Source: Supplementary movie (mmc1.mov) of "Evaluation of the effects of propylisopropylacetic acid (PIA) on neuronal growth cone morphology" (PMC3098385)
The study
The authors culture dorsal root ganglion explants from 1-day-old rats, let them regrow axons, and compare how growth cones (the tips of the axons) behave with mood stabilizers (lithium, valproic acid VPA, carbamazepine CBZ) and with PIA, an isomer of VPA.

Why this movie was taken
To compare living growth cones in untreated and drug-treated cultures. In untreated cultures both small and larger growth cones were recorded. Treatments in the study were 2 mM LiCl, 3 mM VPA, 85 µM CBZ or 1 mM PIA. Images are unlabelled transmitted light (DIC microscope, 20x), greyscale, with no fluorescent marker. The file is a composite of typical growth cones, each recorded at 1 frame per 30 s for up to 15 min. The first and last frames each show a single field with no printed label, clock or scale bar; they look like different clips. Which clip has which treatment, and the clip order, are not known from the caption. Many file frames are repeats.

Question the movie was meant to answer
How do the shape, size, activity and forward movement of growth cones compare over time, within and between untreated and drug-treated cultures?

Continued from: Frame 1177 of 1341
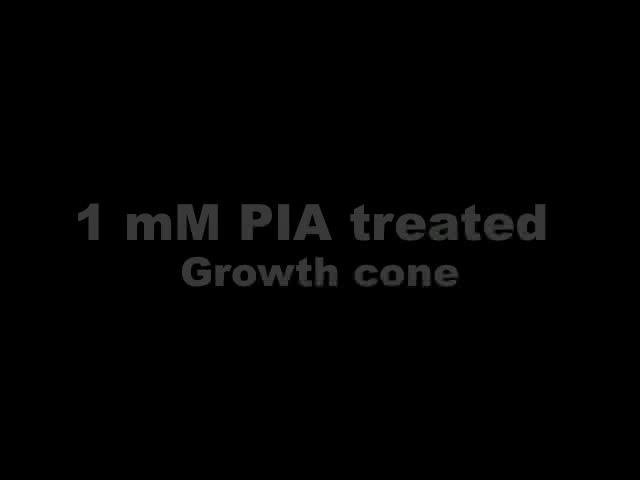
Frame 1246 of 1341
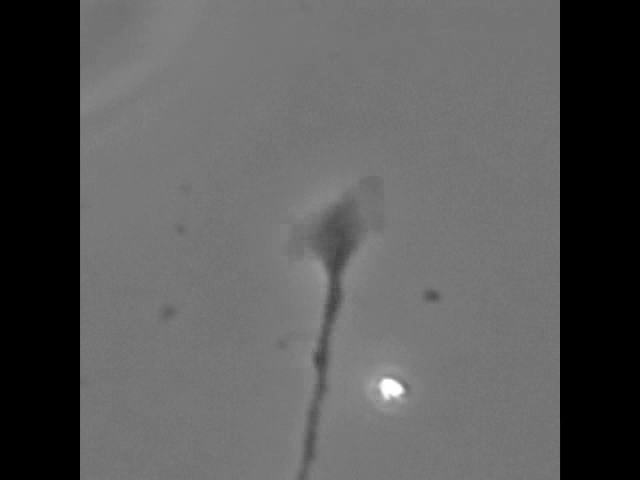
The PIA-treated axon carries a growth cone that is protruding on both flanks of a well-filled centre. The shaft thickens slightly and flares into a dense, diamond-shaped body, probably the central domain, where microtubules and organelles have entered and begun to splay. Thin, pale veils, probably actin-rich lamellipodia, extend from it, one sideways and the other forward on the opposite side. No distinct filopodia stand out, although image compression blurs the veil margins, so fine spikes and the true spread could be missed.

With its veils the cone is several shaft-widths across, which fits PIA-driven spreading but is no stronger evidence than the broad untreated cone. The forward veil hints at a bias to that side; whether the centre follows it, as in the VPA cone, is untested. The nearly straight shaft fits tension. It bears a small swelling, and a faint filament close by may be a retraction fibre or a short side process. Advance and persistence of spreading cannot yet be judged.

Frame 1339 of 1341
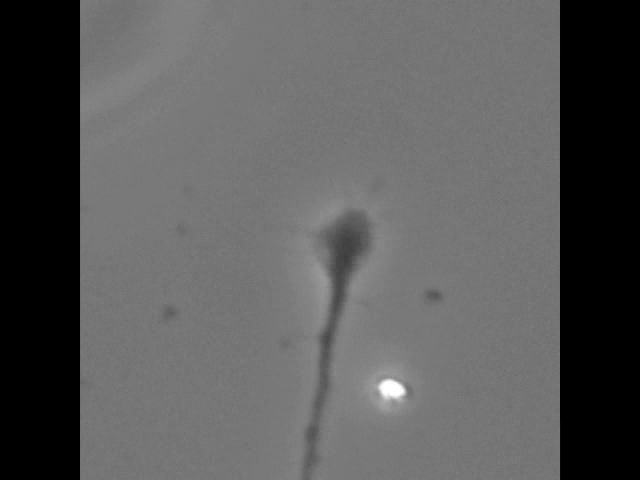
The PIA-treated growth cone spreads, then draws into a dense, club-shaped tip without advancing. The spread shapes that follow the compact one are replays rather than recovery, because the same shapes return in the same order and the shaft swellings jump back with them. Within one pass, the flanking veils become a broader lamella on the forward side and a tapered spike opposite, over a wide wedge. Both are later lost, and faint threads beyond the club are probably retraction fibres. Adhesions probably released or protrusion weakened, letting actomyosin contraction gather the cytoplasm. The centre leans toward the former forward veil, while the cone's base ends about where it began. One pass is less than half as long in file frames as the other drug clips, so lack of advance here is weaker evidence of a stall.

The shaft swelling moves tipward by three to four shaft-widths, then stalls where the faint side filament meets the shaft. Since the cone gains no ground, this favours transport over axon movement.

The lamella did not persist, so the stronger sign of a PIA effect is missing. Every cone here remodels, but one example per condition cannot separate drug action from normal cycling or imaging stress.

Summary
Growth cones steer regrowing sensory axons. From other work, actin protrusion and adhesion generate traction, while microtubules advance to consolidate new shaft. Times are file frames; each looping clip spans at most 15 min.

- Untreated "contracted" cone (frames 61–292): it sends out two arms. The stout one shrinks, while the thin one reaches forward and fills; the old body stays behind.
- Untreated "spread" cone (370–487): it rebuilds veils on both flanks while its centre creeps forward about two shaft-widths.
- Lithium cone (565–730): it advances as a smooth fan, then breaks into fingers, narrows and slips slightly back.
- VPA cone (805–946): it unfolds a one-sided lamella, its centre follows, and its tip becomes a forked wedge.
- CBZ cone (1021–1168): it trades a ribbed hand for a narrow, spiky tip, with little gain at its base.
- PIA cone (1246–1339): it spreads, then gathers into a dense club without advancing.

Every cone remodels, probably as protrusion, adhesion and contraction shift in balance. Abrupt returns to opening shapes are replays.

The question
The movie answers partly: it describes individual cones well but cannot establish drug effects. Untreated cones already range from contracted with long forward reach (61–292) to broad with little advance (370–487). Lithium and VPA cones spread and move forward (565–730, 805–946); the CBZ base gains little (1021–1168) and the PIA cone gains nothing (1246–1339). All four drug-treated cones lose most of their lamella, whereas the untreated spread cone ends broader, so persistent spreading is not a drug signature here. Breadth does not predict advance either. Record length confounds these comparisons: one pass lasts about 24 file frames for the spread cone and 32 for PIA, but 71–84 for the others, so the two cones with little or no advance while broad were also shown for the shortest stretch. With one selected cone per condition, no visible scale and uneven looping playback, average size, activity and speed cannot be compared, and the inositol mechanism is untested.

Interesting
1. The wider lamella does not reliably predict steering. The VPA cone's centre follows its lamella, but the lithium cone veers toward the shorter, denser side of its fan, and the contracted cone's thin arm wins. Adhesion or microtubule capture may decide. I am confident of the movements, not the cause. Imaging labelled microtubules and paxillin, with low-dose nocodazole, would test this.

2. Shaft swellings behave differently. The contracted cone's stays fixed. The spread cone's travels over four times as far as the cone, and the PIA one moves and then stalls. The lithium one moves tipward about six shaft-widths with its advancing cone, then slides back as the tip slips. The last resembles the bulk movement of distal axons in chick sensory neurons (PMC5544698); the spread and PIA swellings could be cargo packets or actin waves. I am confident of the movements, not their nature. Labelled mitochondria, vesicles and actin with kymographs would distinguish these.

3. Lithium and CBZ cones narrow, then slip slightly back, and the lithium shaft recoils with its tip. Adhesion loss may let shaft tension win, although imaging stress is possible. I am moderately sure of the slip. Traction force microscopy, blebbistatin and lower light exposure, with untreated controls, would test this.

